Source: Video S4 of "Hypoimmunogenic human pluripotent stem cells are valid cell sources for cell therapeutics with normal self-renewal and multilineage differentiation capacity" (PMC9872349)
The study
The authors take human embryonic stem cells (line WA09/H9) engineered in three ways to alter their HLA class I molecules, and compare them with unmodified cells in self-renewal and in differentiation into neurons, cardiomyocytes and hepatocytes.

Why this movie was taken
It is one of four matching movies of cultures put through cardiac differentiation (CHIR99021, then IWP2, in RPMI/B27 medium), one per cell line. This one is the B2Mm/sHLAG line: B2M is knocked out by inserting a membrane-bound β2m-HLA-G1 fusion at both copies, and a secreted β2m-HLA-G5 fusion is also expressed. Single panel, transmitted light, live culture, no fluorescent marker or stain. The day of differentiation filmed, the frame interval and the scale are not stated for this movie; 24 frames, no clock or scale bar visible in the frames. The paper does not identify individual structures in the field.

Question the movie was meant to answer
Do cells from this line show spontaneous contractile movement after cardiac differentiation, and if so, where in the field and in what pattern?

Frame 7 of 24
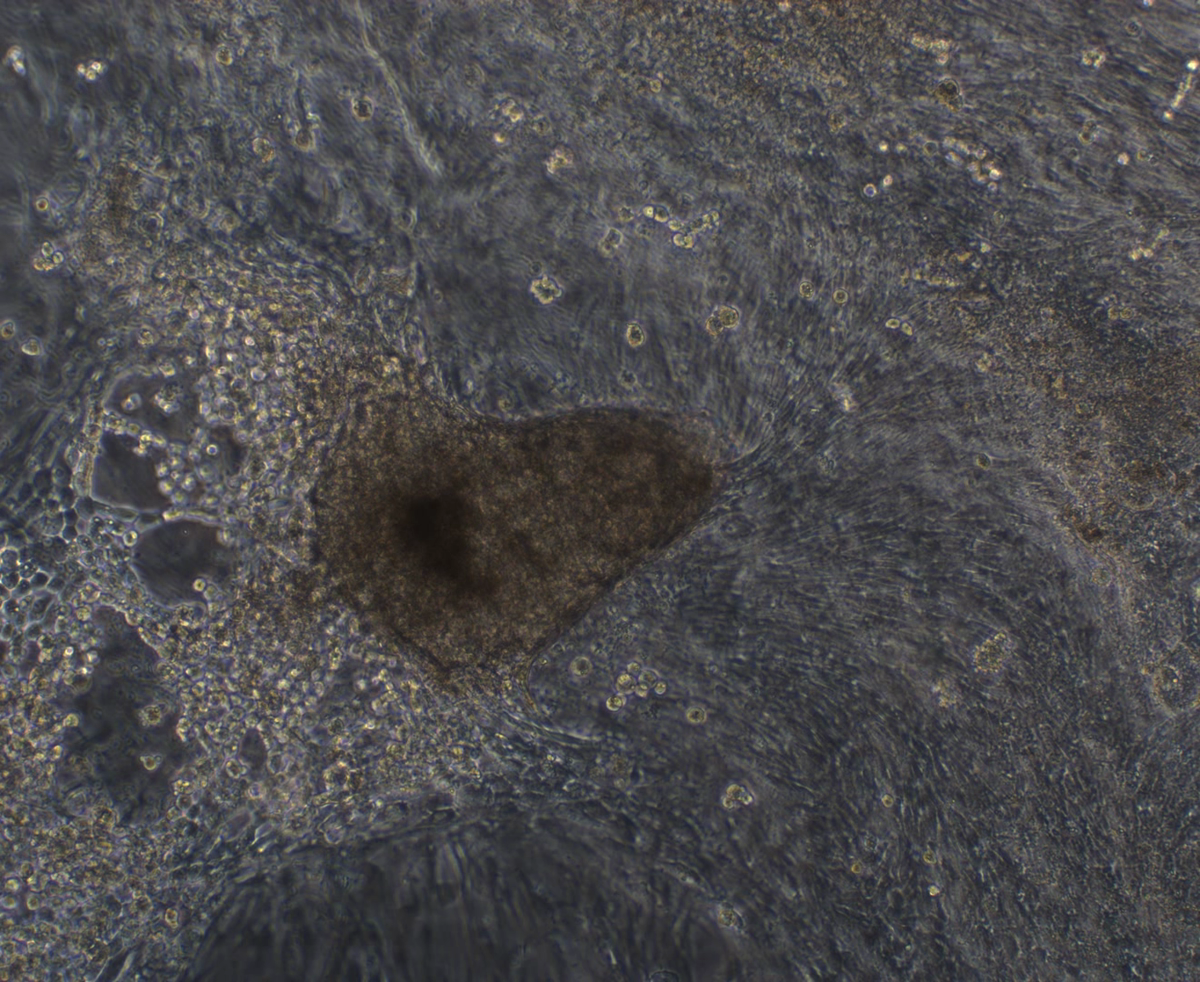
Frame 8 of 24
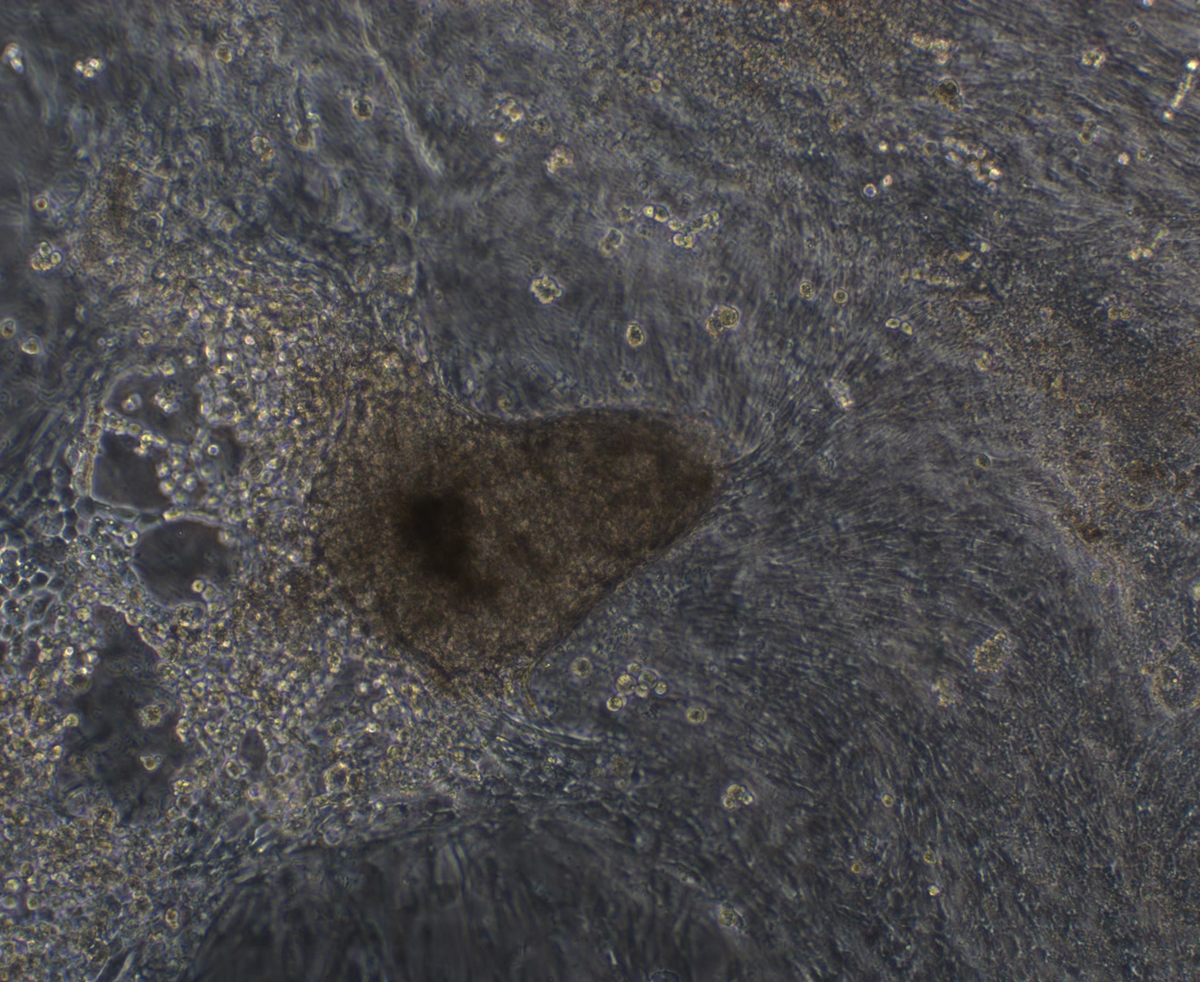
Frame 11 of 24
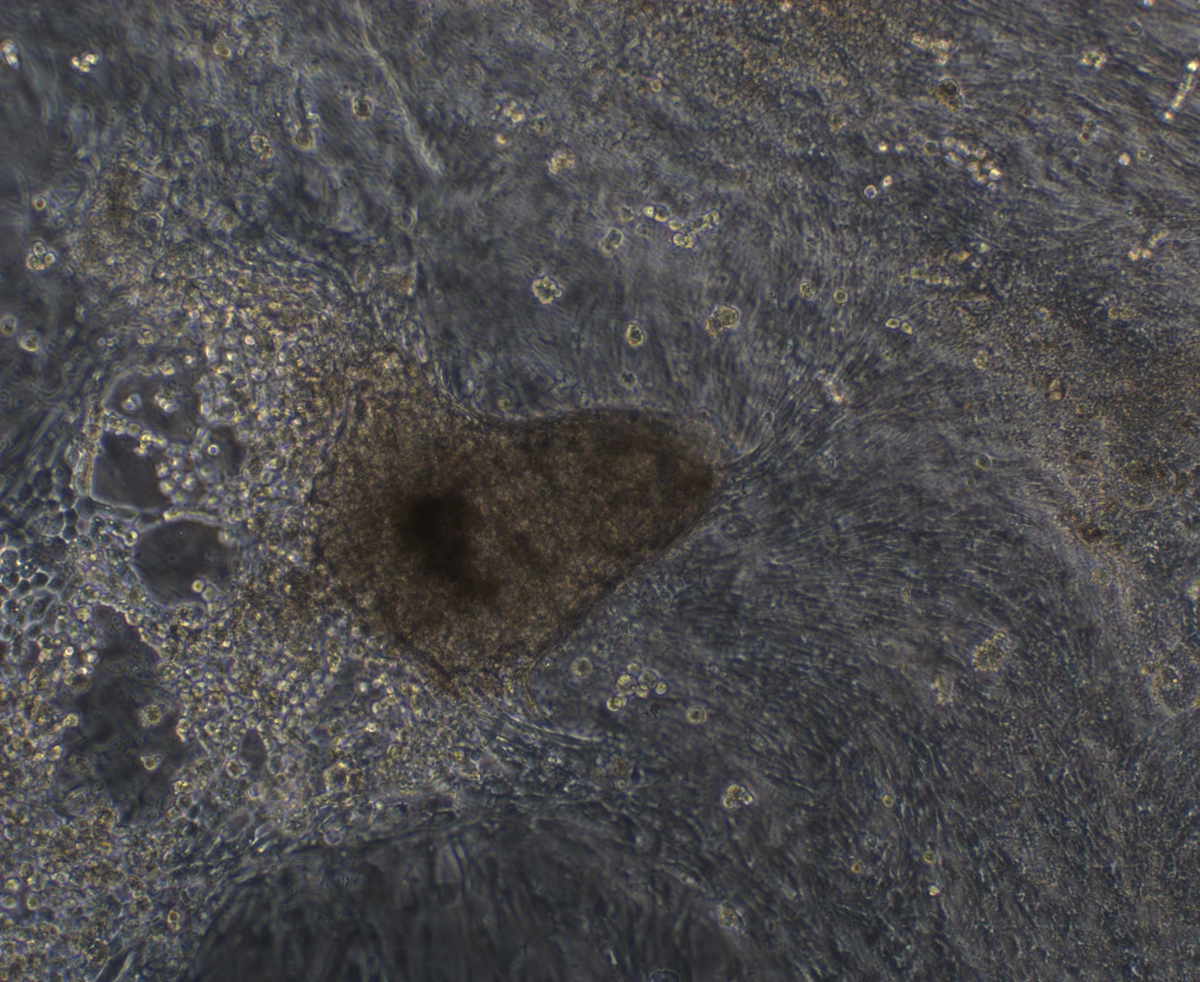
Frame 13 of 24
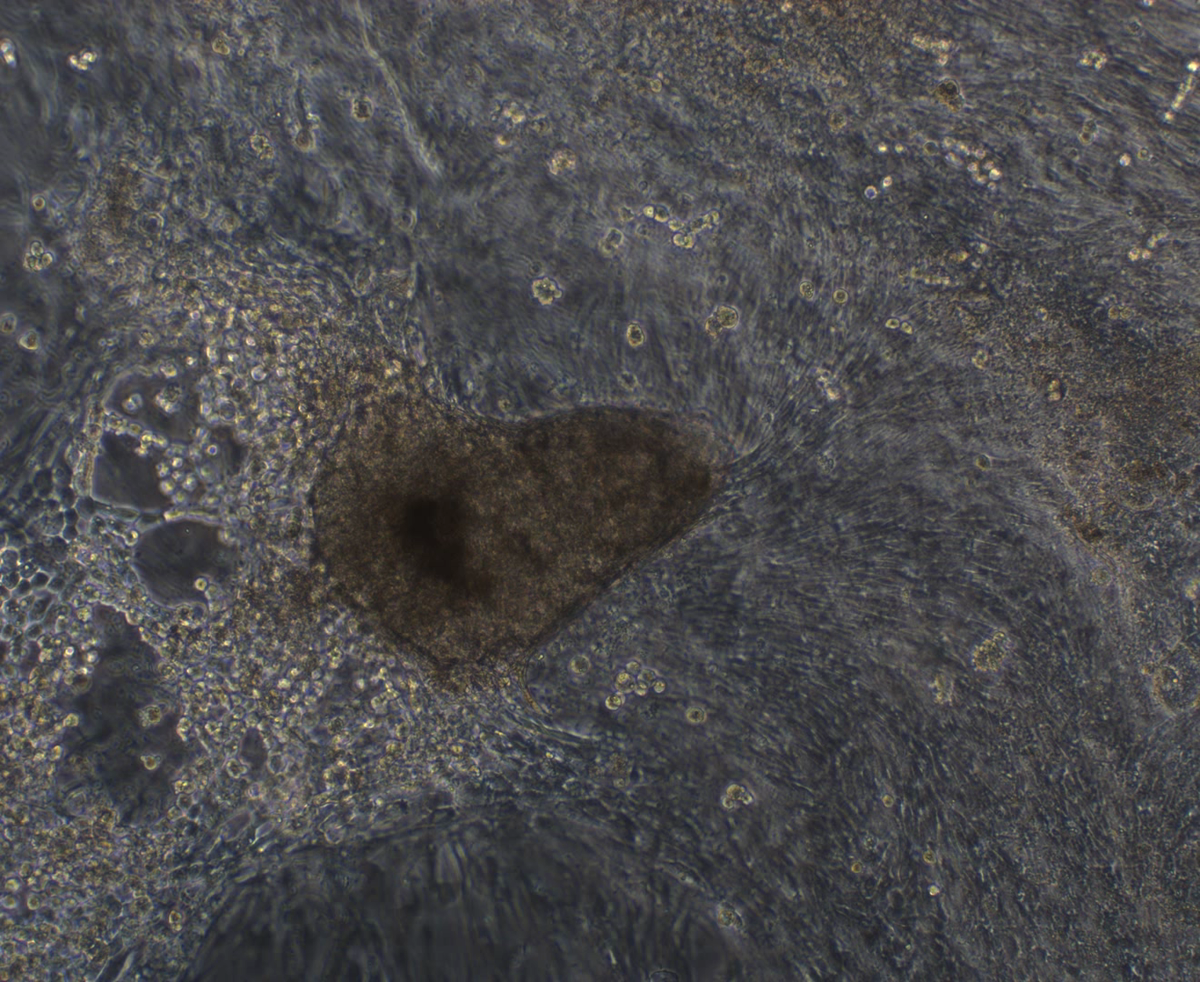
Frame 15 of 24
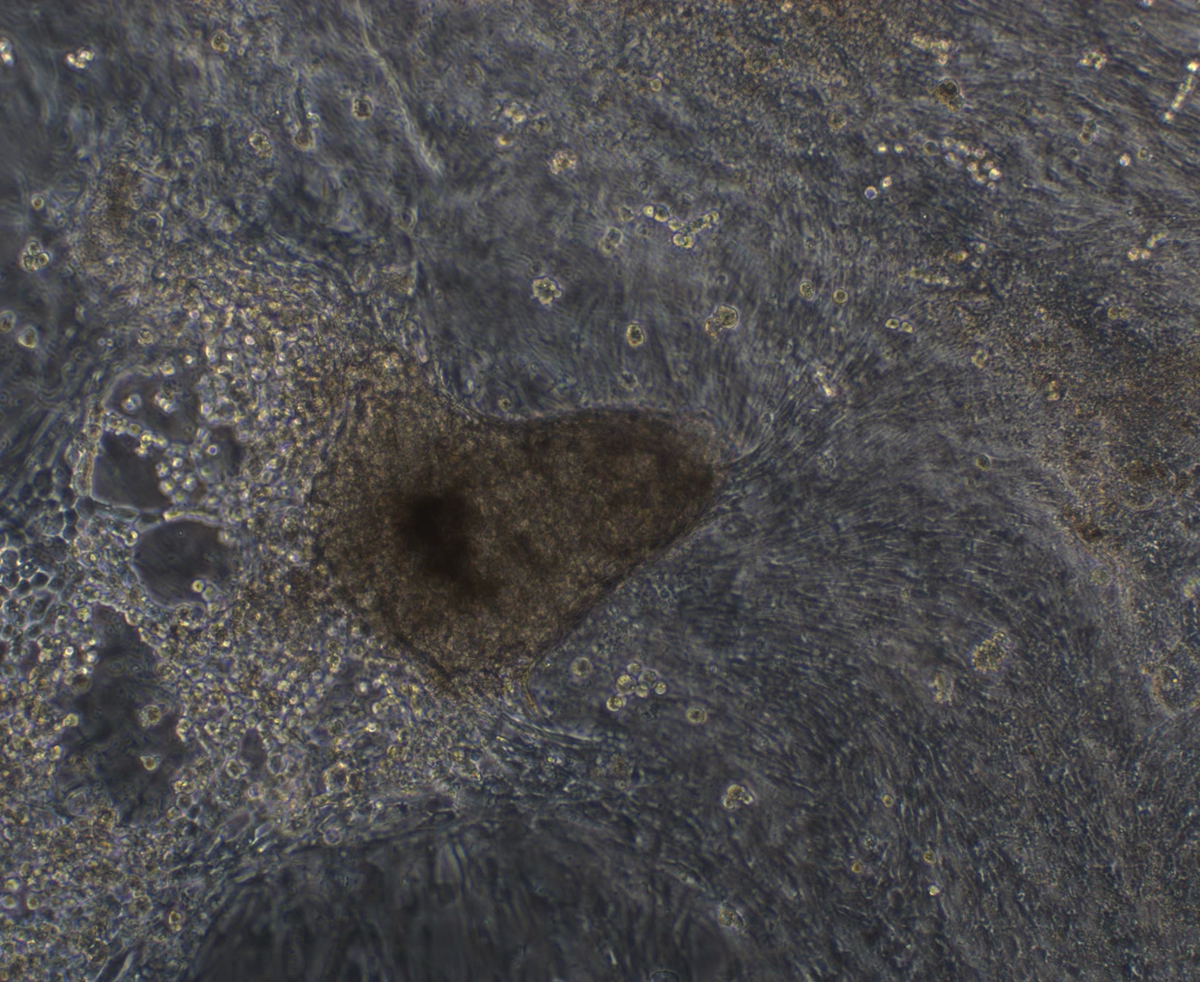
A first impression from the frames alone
The four contractions are hard to explain as one identical beat sampled at different phases. Frames 13 and 14 are both near the largest shortening, with rest at frames 12 and 15. The contractions at frames 7, 10 and 18 reach only about 57%, 28% and 38% of that, each with rest or near-rest on both sides. If frames are evenly spaced and every beat had the same single-peaked shape, the beat at frames 13-14 stays near this height for a full frame interval. Any copy of it would then be caught by some frame at about that height, so the three smaller events do not fit. This argues against the phase-sampling reading in the earlier notes. Remaining options are real beat-to-beat differences in amplitude or duration (recruitment, calcium release), two separate beats at frames 13 and 14, or uneven or duplicated frames. Displacements come from the frames and notes; the argument and cell-level causes are inference.

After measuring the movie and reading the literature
One heart-cell twitch outlasts the others, or doubles
In a 24-frame film of one beating clump of lab-grown human heart cells, 1 of 4 clear contractions stays full for two frames while 3 of 4 are caught for a single frame at 25-54% height, so either that beat was longer, two beats came close together, or the frames were not evenly timed.

First, the limits: true frame times could not be recovered, there is no voltage or calcium record, and this is one clump with four clear events.

The first reader's heights are right. With slow drift removed, contraction over 231 small regions is 0.54 at frame 7, 0.25 at frame 10, 1.01 and 0.99 at frames 13 and 14, and 0.36 at frame 18, against a resting scatter of 0.0095. Frames 13 and 14 are distinct exposures: the core loosens by about 1 px, and debris keeps drifting. A 5% sharpness step at frame 13 suggests a video-coding refresh, which might pull frame 14 slightly towards 13; untested.

Does this rule out one identical beat caught at different moments? With evenly spaced frames, yes. A free-shape single-peaked beat misses by SSE 0.215; 30 simulated sets of identical beats miss by at most 0.001. Wild-type passes (0.0002). B2MmHLAG is borderline (0.0026), with its own event spread over frames 13-15. Neither contains a full two-frame plateau, so they are partial controls. Wild-type shows plain phase sampling, with two of seven beats read as 0.13 and 0.59.

The conclusion is narrower than the finding suggests. Drop the 13-14 event, or count it as two beats, and the rest fits perfectly, though so few points fit easily. So 3 of 4 events need no change in beat strength; a contraction shorter than one frame interval would give them. Only 1 of 4 is odd.

Timing is the weak point. Jitter of 10-20% between frames rescues an identical beat in rare draws. Drifting debris gives a rough clock: 13-to-14 is 1.08 +/- 0.14 of trend, not short, and the intervals around frames 10 and 18 are not long. But 7-to-8 is 1.40, which counts towards uneven timing, and the debris is pushed by the beating.

Regional maps differ between events, and one component of the core's motion is equal in three of the four. Changed recruitment or a spreading contraction seen early and late would look alike.

The paper uses the films only to show beating; I found no trace or rhythm analysis, and its single-cell action potentials look regular. Unequal and irregular beats are known in unedited stem-cell cardiomyocytes, including 8% of control cells in one calcium study and beat-rate variability in hESC-derived cells. Nothing links this event to the HLA edit. Verdict: a real measurement, mostly phase sampling, with one unresolved event of a familiar kind. Original timing, or filming at 30-50 frames per second (as), would settle it.

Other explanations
1. Identical beats, even frames: not supported; SSE 0.215 against <= 0.001 simulated. The argument extends to strict aliasing of any period for a single-peaked beat (inference, not simulated). <3%.
2. Identical beats, uneven intervals: alive, 30%. For: 10-20% jitter can suffice in rare draws; 7->8 = 1.40 +/- 0.14 and 12->13 = 0.59 +/- 0.14 are off trend. Against: 13->14 = 1.08 +/- 0.14 is not short; 9->10 = 0.91, 10->11 = 0.78, 17->18 = 1.10 and 18->19 = 0.94 are not long, so frames 10 and 18 are not rescued. The clock is weak: 15 tracks, some probably the same particle twice, moved by the beating itself, errors probably optimistic.
3. Exact duplicate frame: excluded. Partial coding bias of 14 towards 13: untested; it could inflate the 0.99.
4. Two short beats at 13 and 14: fits perfectly; needs an interval of about 1 frame where the others are about 3-4.5. 28%.
5. Whole-clump amplitude or recruitment variation: regional patterns differ at 7, 10 and 18, but a spreading contraction sampled at different phases would look alike. 10%.
6. Stage or brightness artefact: rejected. A 5% sharpness step at 13 is present but small.
7. Effect of the B2M/HLA-G edit: no support; one field per line, no replication.

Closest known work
Nearest, PMC3433449 (opened): calcium rhythm of iPSC cardiomyocytes sorted as regular/irregular with stable/varying amplitude; 8% of CONTROL cells abnormal at baseline, 14% of CPVT cells; early and delayed afterdepolarizations in CPVT cells. Same: unequal spontaneous beats. Differs: single cells, calcium/voltage, time-resolved. Left as new: only that one clump of this edited line gave one such event on film.
PMC6773847 (opened): beat-rate variability in hESC- and iPSC-derived cardiomyocytes by MEA. Same: irregular intervals. Differs: electrical, no contraction height.
PMC8802108 (opened): extreme interbeat intervals in hPSC-CM clusters by AFM/MEA with aminophylline; notes baseline variability. Differs: drug.
PMC3984432 (opened): label-free video correlation of single iPSC-CM beating at 30-50 frames per second. Same measurement, adequate sampling.
PMC5754453 and PMC8178324: listing only, not opened.

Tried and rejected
First tracking script failed on a library argument, rerun as a check. Global PCA was dominated by non-beating motion in this movie and replaced by local drift-corrected blocks. Motion blur as a sign of mid-movement frames: uninformative, and no blur control was made. Original AVI timing: no file in the sandbox. One simulation returned nothing, rewritten as a check. B2Mnull unusable. Searches on long-QT/double beats and HLA-edited cardiomyocytes listed no matching report. Earlier wording that no focus or sharpness change matches the events, and that B2MmHLAG plainly passes, was too strong and is narrowed here.

